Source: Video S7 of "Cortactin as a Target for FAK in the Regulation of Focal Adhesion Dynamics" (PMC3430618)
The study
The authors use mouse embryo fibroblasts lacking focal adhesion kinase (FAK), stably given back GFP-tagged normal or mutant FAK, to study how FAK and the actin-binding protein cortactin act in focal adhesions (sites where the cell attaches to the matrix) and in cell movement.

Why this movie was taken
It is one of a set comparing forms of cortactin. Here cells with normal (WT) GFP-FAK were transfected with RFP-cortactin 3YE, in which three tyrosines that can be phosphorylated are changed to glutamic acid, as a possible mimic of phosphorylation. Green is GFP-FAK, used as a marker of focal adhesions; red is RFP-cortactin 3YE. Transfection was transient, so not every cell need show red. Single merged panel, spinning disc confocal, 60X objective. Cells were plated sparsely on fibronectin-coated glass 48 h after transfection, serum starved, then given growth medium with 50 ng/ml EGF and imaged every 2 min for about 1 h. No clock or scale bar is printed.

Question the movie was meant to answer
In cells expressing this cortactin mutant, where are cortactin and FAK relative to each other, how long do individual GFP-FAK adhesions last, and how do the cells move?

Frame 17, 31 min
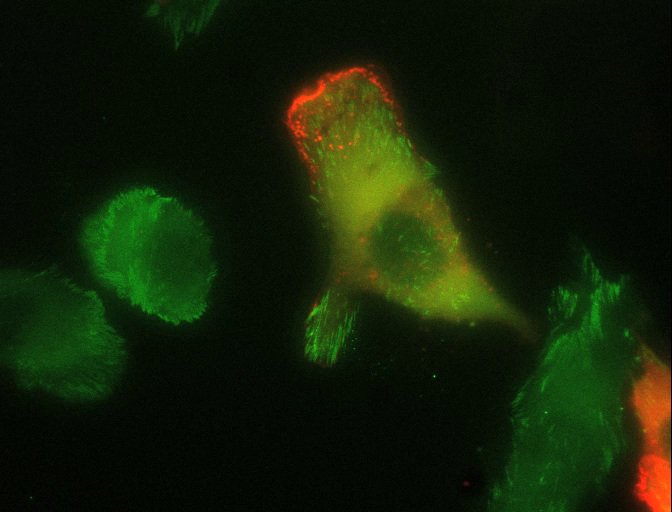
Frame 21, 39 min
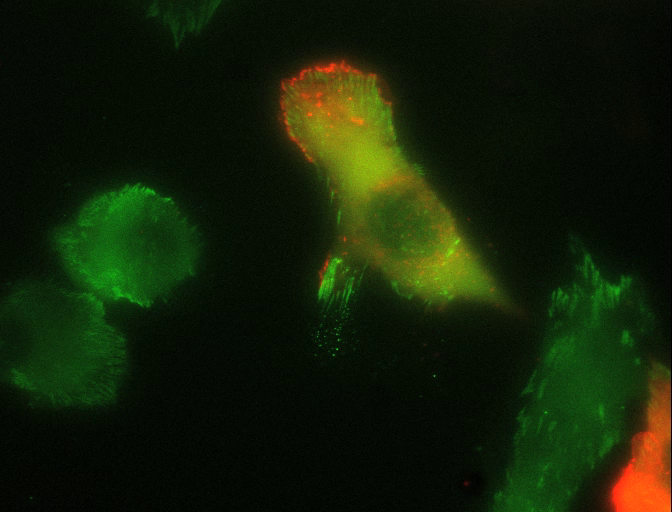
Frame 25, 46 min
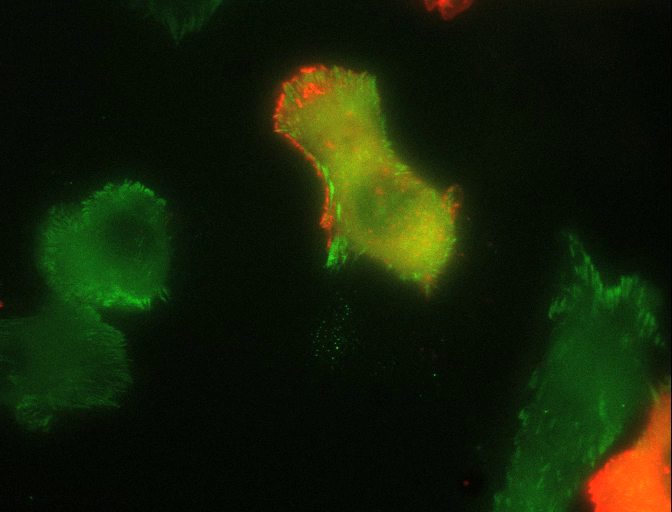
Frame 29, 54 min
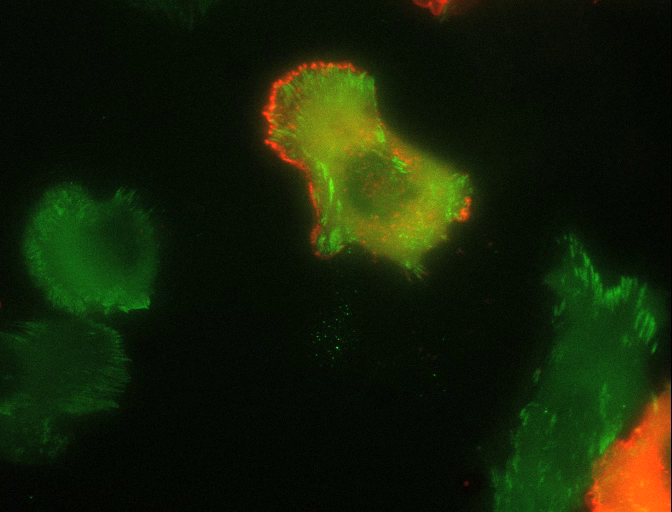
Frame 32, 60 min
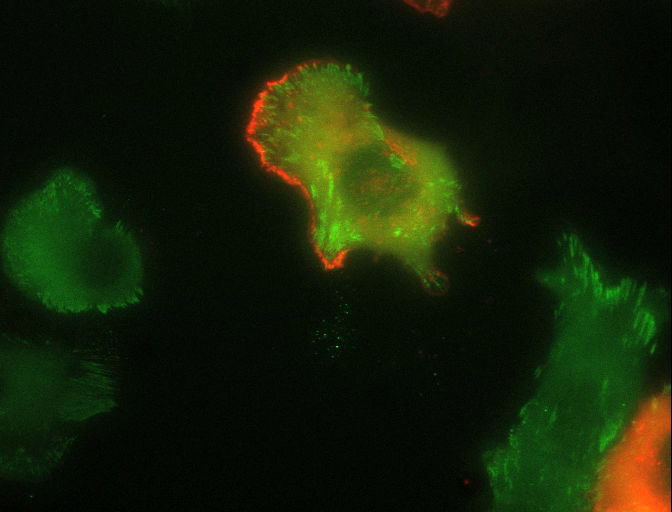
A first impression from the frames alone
Retracting lobe sheds rows of FAK-positive, cortactin-poor dots that stay fixed for about 25 min. Seen: as the lobe's FAK streaks shorten from about 35 min, their outer ends break into rows of dots along the former streak lines. The dots stay put with no visible cell body over them and are still detectable, dimmer, at 60 min. No cortactin signal is evident on them. Known: FAK is cytoplasmic, so lasting extracellular FAK implies enclosure in membrane or trapping in ripped-off adhesion material; retraction fibres and migrasomes are known routes. Inference: adhesion release here is partly mechanical shedding, and each streak breaks at intervals along its length. An RFP-negative neighbour leaves similar marks, so cortactin 3YE is not required.

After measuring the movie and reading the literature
Retracting cells leave FAK dots behind
In three of the four cells seen pulling back from bare glass, specks of the adhesion protein FAK stayed behind, and in the best-measured cell they lay where adhesions had been and lasted at least 23 minutes.

What the remnants are made of and why they stay cannot be tested here: there is no membrane or integrin marker and no bleaching. What follows is what was seen, then what is inferred.

A crawling cell must release its rear adhesions. Cytoplasmic adhesion proteins such as FAK are expected to return to the cell while some integrin may stay on the matrix (established knowledge). In this movie some FAK does not return.

The central cell's lower lobe carries long FAK streaks. Between frames 18 and 20 these withdraw and 25-30 dots remain. As a group they move only with stage jitter; 74% of 31 sites are above 3 sd at 60 min against 0% of control positions, though these sites were picked from the averaged frames. Single faint dots come and go. The sites match streaks in frames 16-18 better than shifted sites. Of 10 sites bare at the start none held a dot; the other 21 could not be tested. Dots beside the right margin appear from frame 14, but old debris is not excluded for the 7 sites followed there. The reported 'rows' were not supported.

The cell body has a red-to-green excess of 0.77; the dots give about zero, like RFP-negative cells. Trapped cytoplasm should have been red, so I infer adhesion plaque. This rests on compressed colour, a few bright dots and a slightly negative, overcorrected value.

Repeats: an RFP-negative neighbour shows bare-glass dots in the last two frames; in Video S6 (cortactin WT) a retracting cell leaves dots, streaks and fibres, again with red equal to blue but at very low signal. In S1 an edge retracts with no visible remnant over high background. That is 3 of 4 retracting cells, and 1 of 5 other movies; three movies (S5, S8, S9) had no clear retraction. Cortactin 3YE is not required; the roles of FAK activity and of cortactin itself are open.

The paper's text and Figs 2, 8 and 9 do not report or show remnants. The nearest paper opened describes integrin-anchored migrasomes that lack paxillin, vinculin and zyxin; fibroblast membrane tracks are also known. New here is only that a focal adhesion protein stays at former adhesion sites; leaving adhesion material behind is a known kind of event, and a prior report of FAK in such remnants cannot be excluded by a search of open papers.

I rate plaque remnants, tethered or free, at about 70%. Bleaching a dot, and co-imaging paxillin, integrin alpha5, tetraspanin-4 and a membrane dye, would decide.

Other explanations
1. Cytoplasm-filled beads or classical migrasomes, about 12%. For: dots on bare glass behind a retracting edge, fibres in S6. Against: cytoplasmic RFP-cortactin should fill them and is not detected, and no growth was seen; migrasomes are reported to lack paxillin, vinculin and zyxin, though FAK was not named in the passages read.
2. Thin living sheet or fibres still joined to the cell and exchanging FAK, about 13%. For: fibres in S6; dots fade while the parent does not. Against: green is near background between dots and the cell has moved away. Not excluded without bleaching.
3. Debris on the glass beforehand, under 5% for the main group: 0 of 10 bare sites held a dot in f1. Open for the 7 right-margin sites.
4. Noise, repeated frames or codec, under 1% for the dots themselves; codec does explain their false red and blue.
5. Cortactin 3YE needed: not required, on one RFP-negative cell (2 frames) and one cortactin-WT cell. An effect on how much is shed is untested.

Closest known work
PMC5674152 (opened, passages read), the nearest: integrin alpha5-beta1 puncta on retraction fibres become migrasomes fixed to matrix. Same: fixed puncta behind a moving cell. Differs: they lack paxillin, vinculin and zyxin and are said not to be focal adhesions; EGTA-left substrate-attached material has integrins but no adhesion components. Left as new: a focal adhesion protein, FAK, remaining at former adhesion sites.
PMC10431708 (opened, passages read): fibroblasts leave beta5-integrin membrane tracks lasting days and the authors suggest an origin in focal or reticular adhesions. Same: integrin-anchored fibroblast remains. Differs: branched tubules; no FAK in the passages read.
PMC10397319, PMC9950420 (openings only, not opened): migrasome formation; FAK not mentioned there.
Recalled, not opened: older reports of integrin left on the substrate at the cell rear; a lead only.

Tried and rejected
Debris present beforehand: rejected for the main group, not for the 7 right-margin sites. True red in dots: not detected, red equals blue. Regular rows: not supported. Cell-wide bleaching as the cause of dimming: not supported, cell GFP flat. Need for 3YE: not supported by two cells. Dependence on FAK activity or cortactin: not testable in S5 or S9. S6 red test: only 1.3/3.3/1.4 counts R/G/B above background, so weak. No physical size: no scale bar. Faint specks after the tail release (about f26) and beside the upper-left cell were not measured.

